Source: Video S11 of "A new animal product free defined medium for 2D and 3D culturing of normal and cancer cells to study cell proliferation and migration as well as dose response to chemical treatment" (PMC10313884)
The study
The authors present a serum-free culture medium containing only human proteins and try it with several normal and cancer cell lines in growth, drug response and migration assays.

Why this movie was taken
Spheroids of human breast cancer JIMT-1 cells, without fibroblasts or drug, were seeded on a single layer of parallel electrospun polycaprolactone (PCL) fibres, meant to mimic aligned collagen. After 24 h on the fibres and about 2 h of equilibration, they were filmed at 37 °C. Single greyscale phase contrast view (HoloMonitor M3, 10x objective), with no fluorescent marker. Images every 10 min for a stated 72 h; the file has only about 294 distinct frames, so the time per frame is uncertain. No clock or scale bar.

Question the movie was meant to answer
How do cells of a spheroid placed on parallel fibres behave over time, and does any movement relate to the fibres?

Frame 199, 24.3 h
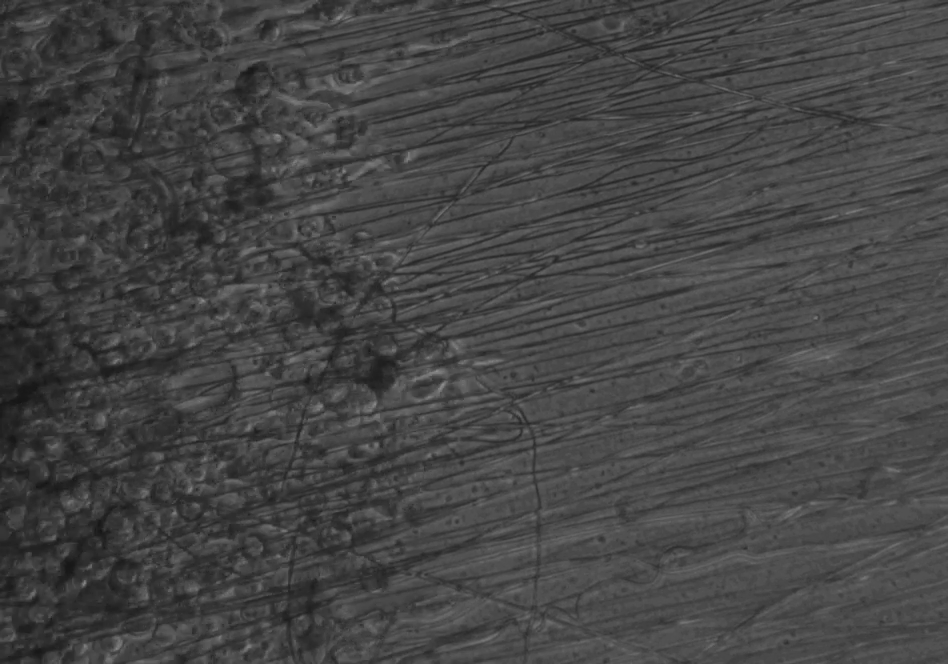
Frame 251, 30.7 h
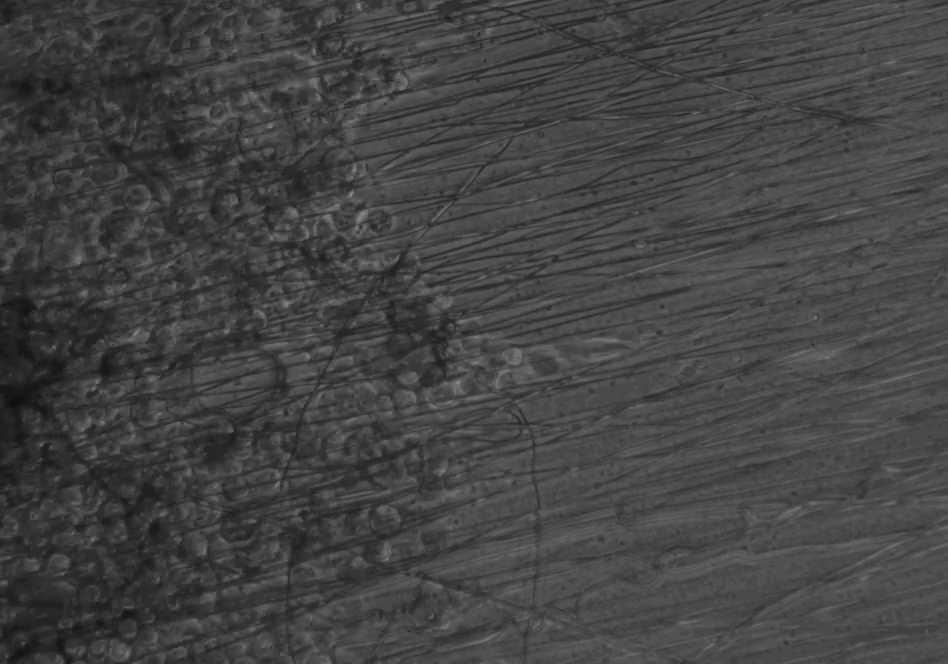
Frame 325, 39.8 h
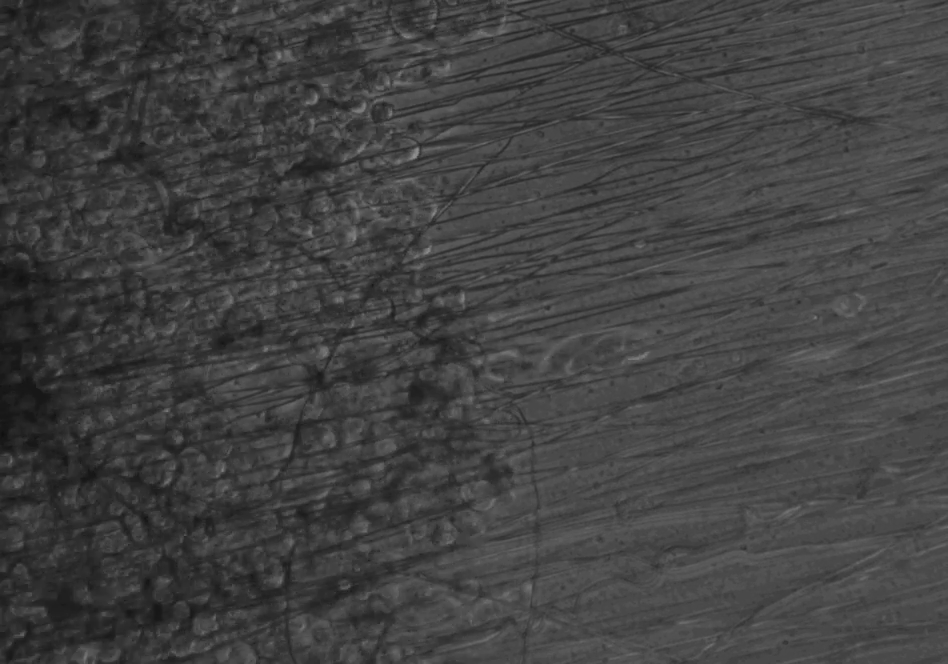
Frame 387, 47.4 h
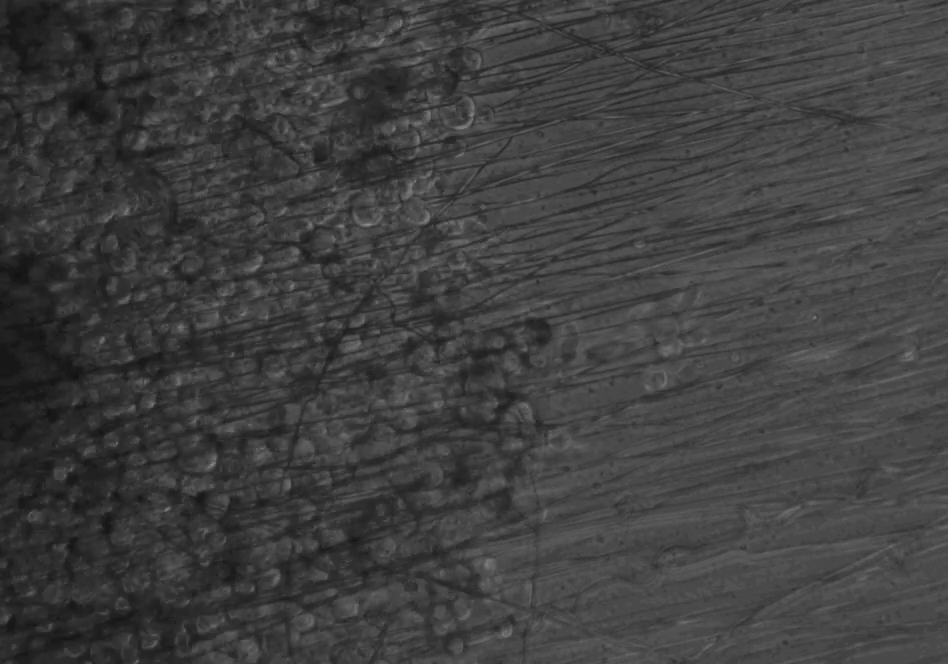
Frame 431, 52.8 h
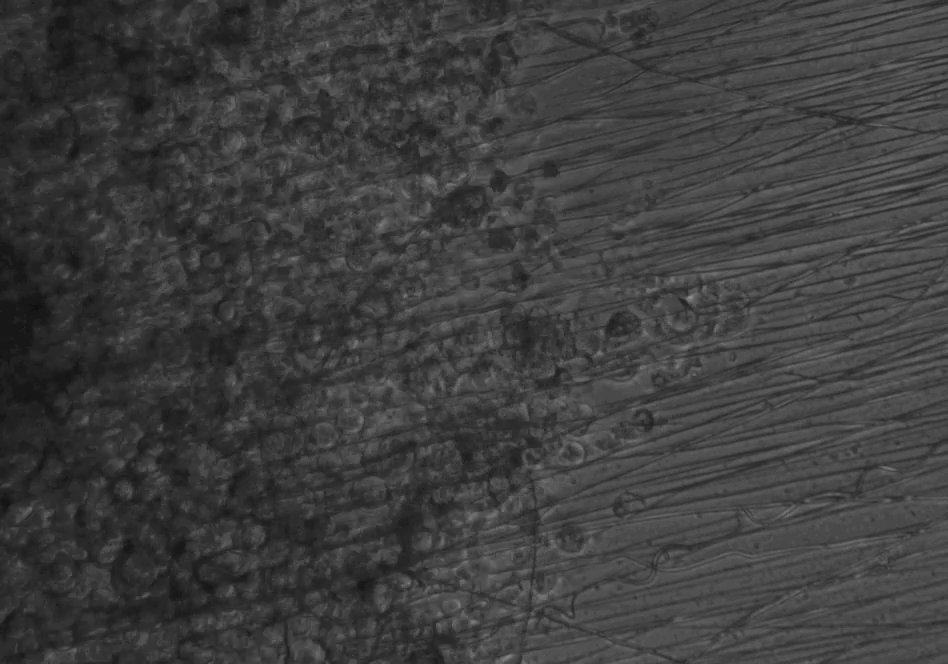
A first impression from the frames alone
A dark focus with radiating lines forms on the crossing fibre, which then looks kinked: possible cell pulling on the scaffold. Seen: between 24 and 35 h the stray fibre beside the clearing runs as a fairly smooth slanting line with no node. By 37.0 h a dark focus with lines radiating from it sits where the clearing's outward rim meets this fibre. At 39.1-39.8 h the fibre bends at that point, and a trace of the bend remains at 43.1 h; the focus stays nearly in place. The more distant hooked crossing fibre does not visibly move, so stage drift is unlikely to explain a local bend. Inference: cells at the rim may anchor on the loose fibre and pull it, making it a natural force gauge. The timing, near the whole-colony surge and just before the clearing collapses, is suggestive. The notes treat the fibres as passive.

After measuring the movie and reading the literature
Cells gather on a fibre without visibly bending it
In one event in one movie, a dark knot, probably of cells, on the edge of a hole in the tumour-cell colony is carried up to a stray plastic fibre and sits on it for about three hours, but the fibre does not measurably bend: its slight bend was there before the knot came and stayed the same after it left.

What the claim needs and cannot get here comes first: no force, myosin or fluorescence test is possible on this file, and the event is single. The test that can be run, whether the fibre bends, came out against the claim.

The first reader saw a dark, star-like focus where the rim of an interior clearing meets a stray crossing fibre, and suspected cells pulling the fibre into a kink. The focus is real. The kink is not new.

The focus is first clear on the clearing's right-hand rim at about frame 281 (34.4 h), well short of the fibre. It rides outward with the rim, from x=261 px at frame 283 to 330 at frame 309, passing over the fibre at about x=316, drifts back to 313, and breaks up at frames 327-329 as the clearing is lost. It was carried to the fibre, not formed on it. Several 'radiating lines' are scaffold fibres that already converge there; others appear with the focus and are probably cell edges (inference).

I traced this one fibre every four frames after aligning to the empty scaffold. At the contact it is displaced by 2 px or more in 0 of 46 time points, and in 0 of 7 with the focus on it. Its bend stays near 9°: 9.1±0.9° just before, 9.3±0.7° with the focus, 9.2±1.0° just after. The tracer recovered artificial deflections of 3 px or more. The reader's own refuting condition, the same bend in earlier sharp frames, is met.

Some measurements are less tidy. A sub-pixel local shift (+0.26 against +0.07 px) exists but points away from the clearing and does not relax; one scaffold patch read -4 px; tracing is unreliable near the top of the fibre. Movement below about 1 px is not excluded.

The simplest account is a dark knot on a moving rim overlying a fixed bend. Force without displacement remains possible: the fibres were spun on a plastic backing and may be too stiff or well attached. A weaker idea survives, that the crossing briefly held the rim, since the clearing is pointed there; but the rim also reverses away from the fibre.

In S12 the stray fibre mostly moved with its surroundings wherever it could be matched, though not under cells. The source paper describes back-and-forth movement; I found nothing in it on fibre deflection. Calibrated deformable fibres that cells do bend are known, as is tension at gap edges. As a force gauge, this observation fails.

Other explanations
1) Cells pull and bend the fibre (first reader). FOR: star shape, pointed clearing. AGAINST: 0 of 7 time points on the fibre show it, no change of angle, no relaxation at the collapse. Probability 0.03 for bending of 2-3 px or more; force without visible displacement (stiff or attached fibre) stays open and untested.

2) The fibre crossing passively anchors the clearing rim. FOR: the focus stays over the crossing f303-327, the rim is pointed there, focus and clearing go together at f327-329. AGAINST: 1 event; the focus crosses the fibre and drifts back 17 px; rim reversals also occur off the fibre. Probability about 0.15.

3) Focus change or stage drift. AGAINST: shifts in the window are 0.35 px or less at correlation 0.92-0.99; it cannot create the focus. Probability 0.02.

4) The clearing is a fluid-filled dome or lumen whose rim puckers before deflating. FOR: round, bright, quickly lost. AGAINST: no height information. Untested; compatible with the best explanation.

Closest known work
Nearest opened: PMC12557527 (passages): cells deflect suspended photopolymerised fibres and deflection is converted to force. Same idea as the first reader's; there the fibres are deformable, calibrated and do deflect, here none was measured.
PMC4309897 (opened, passages): epithelial gaps over non-adherent areas; edge tension, substrate stresses within about 10 µm of the gap edge that peak near closure then fall suddenly. Similar to a tense clearing rim; no fibres, no star focus, and force was measured there but not here.
Not opened, abstracts only: PMC10008632 (contraction opens holes in smooth muscle sheets) and PMC10690596 (tense fluid-filled epithelial domes).
Left as new: nothing about fibre bending; only an unlabelled single event of a rim knot halting at a fibre crossing, not found in print by a title-and-abstract search.

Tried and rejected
Fibre bending (0 of 46 time points at 2 px or more, with injected-deflection control). Stage drift (0.35 px or less in the window). Wider scaffold distortion (mostly 2 px or less; weak under cells). Fibre as cause of the colony's halt: not decided; rim reversals occur off the fibre, but the local flow trace right of the fibre is noisy. S12 patch matching after kept frame 300: unreliable, control patches also shift.

